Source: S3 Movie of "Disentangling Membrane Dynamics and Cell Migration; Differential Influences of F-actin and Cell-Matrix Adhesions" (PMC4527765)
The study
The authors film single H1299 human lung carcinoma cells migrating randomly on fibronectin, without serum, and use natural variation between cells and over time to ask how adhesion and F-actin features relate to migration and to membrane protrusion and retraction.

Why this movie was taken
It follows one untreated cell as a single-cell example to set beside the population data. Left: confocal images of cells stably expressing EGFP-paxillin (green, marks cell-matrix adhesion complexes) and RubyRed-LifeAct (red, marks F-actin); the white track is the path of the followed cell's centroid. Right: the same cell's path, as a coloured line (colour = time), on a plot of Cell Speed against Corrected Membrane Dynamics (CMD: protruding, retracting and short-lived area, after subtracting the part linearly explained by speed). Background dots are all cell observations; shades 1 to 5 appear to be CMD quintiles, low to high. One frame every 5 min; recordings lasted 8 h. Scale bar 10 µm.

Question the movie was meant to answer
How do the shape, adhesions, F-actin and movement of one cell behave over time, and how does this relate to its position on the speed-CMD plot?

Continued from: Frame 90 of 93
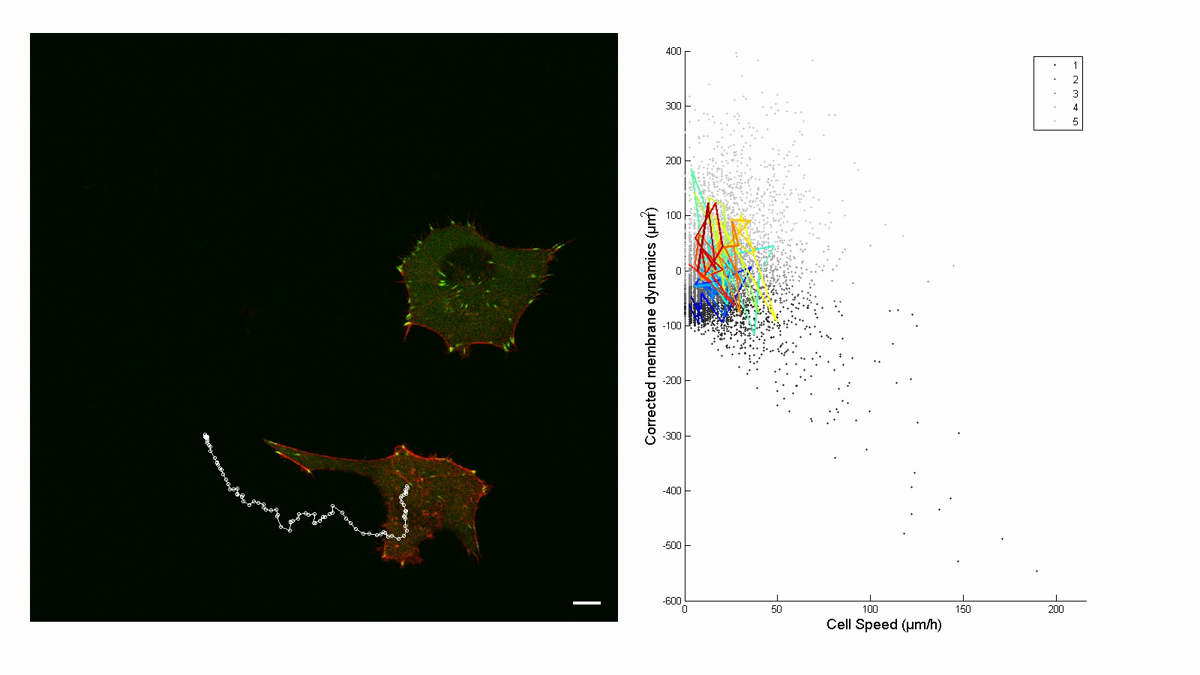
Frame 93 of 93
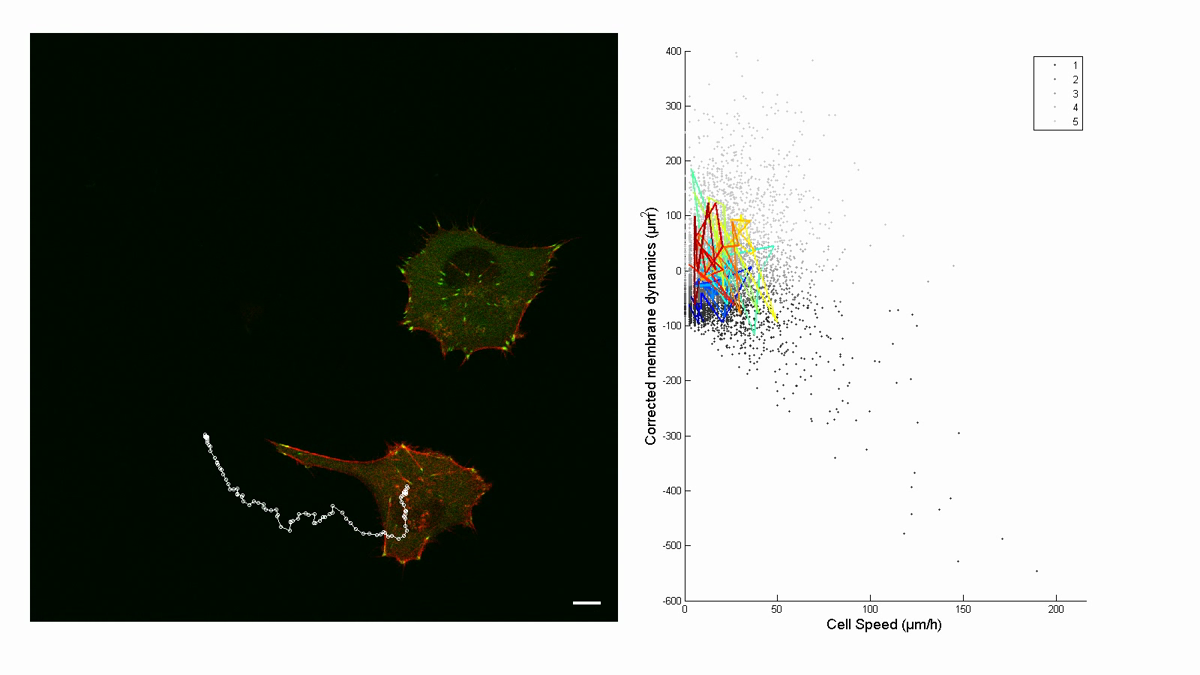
The cell ends by resolving part of the contest, yet stays put. The pointed corner withdraws by about 12 µm, mostly in the first 10 minutes, leaving brief spikes that are probably retraction fibres, and the concave edge beside it largely fills out. The ruffling lobe lasts but quiets into a blunt extension with paxillin at its corners and a LifeAct cable along one side. The flank facing the neighbour regains dense F-actin spikes, with straight bundles just inside.

The tail narrows as its side corner draws in, but its paxillin-rich tip slips only about 1 µm, so rear anchorage persists. The centroid barely moves because these changes largely offset one another. CMD reaches about 100 µm² near 5 µm/h, then drops below zero: remodelling subsides without fast travel.

The neighbour keeps its elongated adhesions near the nucleus and changes little. Over the whole movie, edge activity alone is a poor guide to how far the followed cell goes; where area is gained and lost seems to matter more.

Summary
An H1299 cell moves when actin-driven protrusion, paxillin-containing anchorage and contractile tension (probably from myosin) are coordinated between front and rear. The followed cell stood nearly still for about 40 minutes, ringed by peripheral adhesions, with low speed and low CMD. It then broke symmetry front first: F-actin spikes advanced on one side for 10-20 minutes before the nuclear edge, its paxillin patches already shrinking, collapsed at about 1 h. It travelled persistently until about 2 h, when protrusion shifted to a flank and competing sides made the track turn and zigzag (2-3 h). From 3 to 4 h a rear collapse gave fast displacement, and rapid regrowth of the same corner pulled the centroid back. From about 4 h a tail stayed anchored, repeatedly emptying to a strand and refilling while the body stretched away. After about 6 h the cell turned sharply, mainly by withdrawing one flank, and it ended at 7.7 h nearly stationary, tail still attached. Net displacement was about 72 µm along a winding path of roughly 130 µm.

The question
The movie answers this partly. It clearly shows one cell moving from a rounded, slow, low-CMD state (frames 1-13) to an angular or tailed form that mostly has higher CMD (frames 25-93; mean about -64 µm² at first, about 50 by frames 49-60). Edge remodelling and travel are separable: in five-minute steps slower than 10 µm/h, area gained plus lost was about 60-100 µm² in the first hour but about 110-300 later, as several sides grew or withdrew together (for example frames 86-87). The largest plot swings (frames 42-43, 50-51, 58-59) need care. Plotted speed covers the step to the next frame, while CMD appears to combine area gained in the previous step with area about to be lost, so fast low-CMD points followed by slower high-CMD points mark one burst of re-spreading, not two behaviours. Rear-release steps had CMD near or above zero (frames 13, 40-41). Paxillin adhesions covered about 3% of the followed cell at first, near 1% at 4-5 h, and about 2% at the end, while its corrected edge turnover rose and then eased. This inverse relation comes mainly from the early transition; after 2 h adhesion share hardly tracks edge turnover or speed within this cell. The neighbour keeps more adhesions without travelling far. One cell cannot establish the population trend or causation.

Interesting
1. The anchored tail refills after thinning to a strand (frames 48-78), and its tip moves only about 7 µm from frame 60 to 93. The strand may preserve a route for re-spreading and redirecting. Other H1299 cells of this type often cycle through lateral protrusion, polarisation and tail retraction [PMC4749554]; this cell keeps turning without completing the last stage. Refilling is clear; its role in steering is uncertain, since flank withdrawal did most of the sharp turn. Laser-cut the strand when thin and compare later turning with sham-cut cells.

2. Membrane advances beyond LifeAct cables at concave edges (frames 25-36, 78-90). Local loss of tension, or new actin assembly, may convert a contractile edge into a protrusive one. Moderately sure of the sequence, unsure of the cause. Image myosin light chain and a Rac sensor there, then locally inhibit ROCK or photoactivate Rac.

3. The cell's CMD rises after its quiet first hour and seldom returns to its starting range, while its paxillin adhesions shrink to less than half of their starting share. Loss of anchorage could release the edge, or a restless edge could keep adhesions from maturing; adaptation to imaging or serum-free medium is also possible, and some of the adhesion loss may be dimmer label, although the neighbour's paxillin does not fade. Both trends are visible, but in one cell. Vary illumination and time since plating across many cells, and measure paxillin turnover by FRAP.

